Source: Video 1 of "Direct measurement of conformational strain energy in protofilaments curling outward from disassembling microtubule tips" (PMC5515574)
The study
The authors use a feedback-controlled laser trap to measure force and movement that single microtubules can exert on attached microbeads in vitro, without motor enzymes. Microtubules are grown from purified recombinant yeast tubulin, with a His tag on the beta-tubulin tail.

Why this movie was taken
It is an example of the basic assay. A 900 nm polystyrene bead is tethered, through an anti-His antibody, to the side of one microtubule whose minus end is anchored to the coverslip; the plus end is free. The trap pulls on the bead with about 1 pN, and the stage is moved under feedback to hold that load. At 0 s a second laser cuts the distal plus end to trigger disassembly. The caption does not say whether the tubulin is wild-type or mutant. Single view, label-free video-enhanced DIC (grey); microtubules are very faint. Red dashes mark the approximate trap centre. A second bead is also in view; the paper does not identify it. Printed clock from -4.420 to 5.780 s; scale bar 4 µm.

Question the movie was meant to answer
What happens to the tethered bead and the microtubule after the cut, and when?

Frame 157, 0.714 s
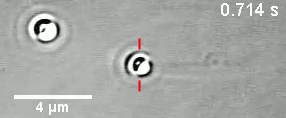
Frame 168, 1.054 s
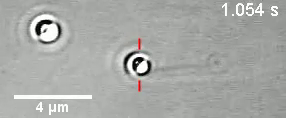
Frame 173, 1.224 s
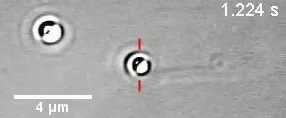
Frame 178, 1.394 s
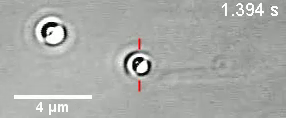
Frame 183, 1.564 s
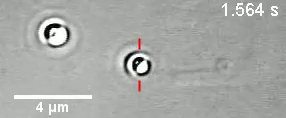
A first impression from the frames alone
The bead is pushed toward the minus end, against the load, for about 0.2 s before it lets go. By tracking in the earlier notes, the bead stays within a few nanometres for about 0.7 s after the cut. It then moves 10-20 nm minus-endward in the trap, while the coverslip markers shift about 25 nm the other way. Net displacement is roughly 20-35 nm, held until 0.918 s, and at 0.952 s the bead jumps plus-endward. Simple bond rupture gives only the jump, and no motor is present. Inference: curling protofilaments lever the bead about its tether before the lattice beneath it is lost. The step is sub-pixel, so it rests on tracking and not on visual inspection.

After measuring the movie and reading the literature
Shrinking microtubule shoves its bead before release
About 0.7 s after its tip is cut, a shrinking microtubule moves its attached bead some 33 nm against the laser trap's pull and then lets go; this is the pulse that the source paper set out to measure and names in the video's caption.

What cannot be tested comes first: no uncut, stabilised or varied-load movie is available, nor the sensor record. The movement can be checked here; its mechanism cannot.

The movement is real. I tracked the trapped bead against a second bead that moves with the coverslip. Before the cut their separation is steady, SD 2.1 nm. At about 0.7 s the trapped bead moves 18 nm toward the minus end, against the load. The stage then moves about 30 nm the other way and the bead returns to near its starting place in the trap, as a force clamp should do. Relative displacement peaks at 33 nm, declines to about 21 nm, and ends with release at 0.952 s. None of 131 pre-cut windows comes near it, and odd and even video lines agree.

Video 2, under about 4 pN, gives a smaller pulse, 19 nm, before release; none of 155 pre-cut windows matches it. There the bead's own movement barely exceeds noise, most of the signal is stage movement, and their order is unclear. So 2 of 2 side-tethered events show a pulse, one clearly and one weakly. Video 3 cannot test it.

The shrinking end, visible once the bead is free, retreats at 1.3-1.5 um/s. Extrapolated backwards, it passes the bead centre at 0.83-0.91 s, between pulse onset and release. That fits the tip arriving under the bead, though it is hidden then, and fits wild-type rather than slow mutant tubulin. The same line does not meet the cut arrow at time zero: shortening was faster earlier, or the arrow is approximate.

The likely cause is that curling protofilaments press sideways on the bead and lever it about its tether. That is inference from this movie; the support is the authors' larger data: pulses in 148 of 164 low-force events and lever predictions met across three bead sizes. An axial pull should be preceded by a swing toward the trap centre, which I do not see, but one movie does not exclude it.

The finding is not new. This video's caption announces a brief pulse at 0.7 s and detachment at 1.0 s; the paper plots pulses, measures them against load and draws the lever. A later paper extends the assay to bovine tubulin. Only this event's size, low for 1 pN but within the plotted spread, is unstated. The first reader was right, and rediscovered the paper's central result. It scores low.

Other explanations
1) Axial pull on the tether after the bead swings end-on: about 6%. It predicts plus-endward relaxation first; the largest after the cut is 8 nm for T minus S, with no sustained swing. The paper uses the same argument and saw secondary pulses in 18 of 760 events. Not excluded by one movie. 2) Stage feedback or drift as cause: about 3%. In Video 1 T leads S by about one frame (T +12 at 157 while S is -4), as for a feedback response; in Video 2 the order is unclear, so the ordering is shown in 1 of 2. 3) Tracking, interlace or compression artefact: under 1% for Video 1; less certain for the small Video 2 pulse. 4) Bond rupture alone: predicts only the plus-endward jump; does not account for the pulse. 5) Slow T238V tubulin instead of wild type: tip speed 1.3-1.5 um/s fits wild type (about 1.6) and not the mutant (about 0.2); inference.

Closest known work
PMC5515574, the source (opened): same movie, event, timing and mechanism. Nothing is left as new except the numerical size of this one event, which I did not find stated. PMC9799970 (opened in passages): same assay on bovine microtubules, 100-400 ms pulses against load from the bead rocking about its tether; differs in tubulin species and magnesium (19.2 against 51 nm at 2 pN). Grishchuk et al. 2005: not opened and not found in three searches; known only through the source as earlier pulses with biotin-avidin beads in a fixed trap, below 0.5 pN.

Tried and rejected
First tracking used off-centre boxes; redone, same pulse. A first estimate of tip speed from cut arrow to pulse (about 2 um in 0.7 s, 2.9 um/s) disagreed with the paper's 1.6; direct tip tracking after release gave 1.3-1.5, so the arrow estimate was dropped and the mismatch is reported. The lower half of the bead image shifts up to 14 nm in y at the pulse peak while the upper half does not, which could mean height change or rotation; a larger, opposite difference accompanies release, so it may only follow bead position in the trap, and is not used. The ring alone is too noisy for step size. The dust speck in Video 2 does not travel with the stage and served as a fixed reference.

